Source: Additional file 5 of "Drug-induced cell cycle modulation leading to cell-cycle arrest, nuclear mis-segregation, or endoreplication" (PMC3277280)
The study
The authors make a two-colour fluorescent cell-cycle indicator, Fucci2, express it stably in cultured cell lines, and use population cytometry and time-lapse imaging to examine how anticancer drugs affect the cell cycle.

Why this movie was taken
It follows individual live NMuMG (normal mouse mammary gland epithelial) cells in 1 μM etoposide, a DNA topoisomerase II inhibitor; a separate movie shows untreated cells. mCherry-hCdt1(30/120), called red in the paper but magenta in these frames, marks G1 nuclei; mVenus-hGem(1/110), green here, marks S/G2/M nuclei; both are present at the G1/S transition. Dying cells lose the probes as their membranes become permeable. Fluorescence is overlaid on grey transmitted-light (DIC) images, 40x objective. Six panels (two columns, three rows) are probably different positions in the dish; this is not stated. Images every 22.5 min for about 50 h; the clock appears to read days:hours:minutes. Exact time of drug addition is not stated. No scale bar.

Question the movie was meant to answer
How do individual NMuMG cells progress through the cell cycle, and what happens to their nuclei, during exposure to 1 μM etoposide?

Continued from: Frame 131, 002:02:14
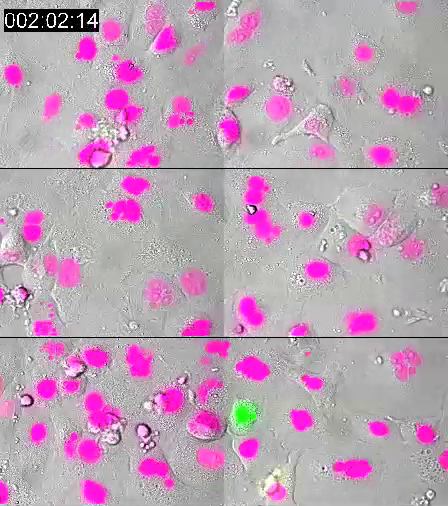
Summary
Fucci2 reports two ubiquitin ligases: SCF-Skp2 confines Cdt1 probe to G1, and APC/C confines geminin probe to S/G2/M. Etoposide is known to trap topoisomerase II on broken DNA. At 00:00 the NMuMG cells were unsynchronised; they divided into separate daughters over the first hours, and these G1 cells entered S phase. By about 13 h most nuclei were geminin-positive and had roughly doubled in area, consistent with an S/G2 delay.

Mitosis never stopped for long, and from about 13 to 29 h many cells entered it. They rounded for roughly an hour, lost geminin abruptly while blebbing, then mostly respread with lobed, clustered or fragmented Cdt1-positive nuclei. In one cell the cleavage furrow visibly formed and reopened before such a cluster appeared. Tangled or broken chromatin probably blocked clean segregation.

Some misshapen nuclei entered S phase again at 29-33 h. From about 24 h in two cells, and mainly from 31 to 42 h, geminin-positive cells lost geminin without rounding and then gained Cdt1 in the same nucleus, probably through premature APC/C-Cdh1 activation. Scattered cells died, one at 20 h and most after 32 h. By 50 h nearly all fluorescent survivors were Cdt1-positive, with one clear geminin-positive holdout.

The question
The movie answers this partly: the outcome is clear, but the mechanism is not. Cells pass G1/S, appear delayed in S/G2, then follow two main routes to a Cdt1-positive state: faulty mitosis or exit from S/G2 without mitosis. Geminin-positive cells, mitoses and lobed nuclei coexist at 20:10. At 001:05:20 Cdt1-positive nuclei, many lobed, dominate beside about ten geminin-positive ones; few remain at 001:15:21 and one at 002:02:14. The transitions themselves show in the intervening frames.

The companion untreated movie helps with cause. Those cells usually round for one image and divide into two smooth daughters, and their nuclei do not enlarge, whereas the typical nucleus here roughly triples in labelled area. So long rounding, violent blebbing, lobed nuclei and nuclear growth go with the drug. But untreated cells also end almost all Cdt1-positive once confluent, so the final probe state alone is not specific to etoposide. Without a DNA label, bridging and ploidy remain inferred.

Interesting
1. Cells skip mitosis, including some with already lobed nuclei. Geminin falls over about 25 min to 2 h without rounding, sometimes through a double-positive state. I am confident of the loss-then-gain, less so of its cause. In RPE-1 cells such collapse from G2 needs p53 and p21 and yields tetraploid G1-like cells (PMC12316910); HeLa cells, whose p53 is disabled, stay geminin-positive at the same dose in the companion movie. Track DNA content, p21 and an APC/C-Cdh1 reporter here, with p21 or Cdh1 knockdown.

2. G1 arrest after faulty mitosis is uneven: some lobed nuclei regain geminin while the brightest stay Cdt1-positive. Damage load or p53 activity may decide. I am fairly confident of the probe switch, but not that DNA is replicated. Combine EdU pulses, 53BP1 imaging and lineage tracking.

3. Deaths arise mainly from Cdt1-positive cells, and some blebbing bodies keep Cdt1 for hours, suggesting apoptosis with delayed membrane rupture. Confidence is moderate, because survivors are mostly Cdt1-positive anyway. Live caspase-3 and propidium iodide imaging would test this; a pH-sensitive corpse label would test engulfment by neighbours.

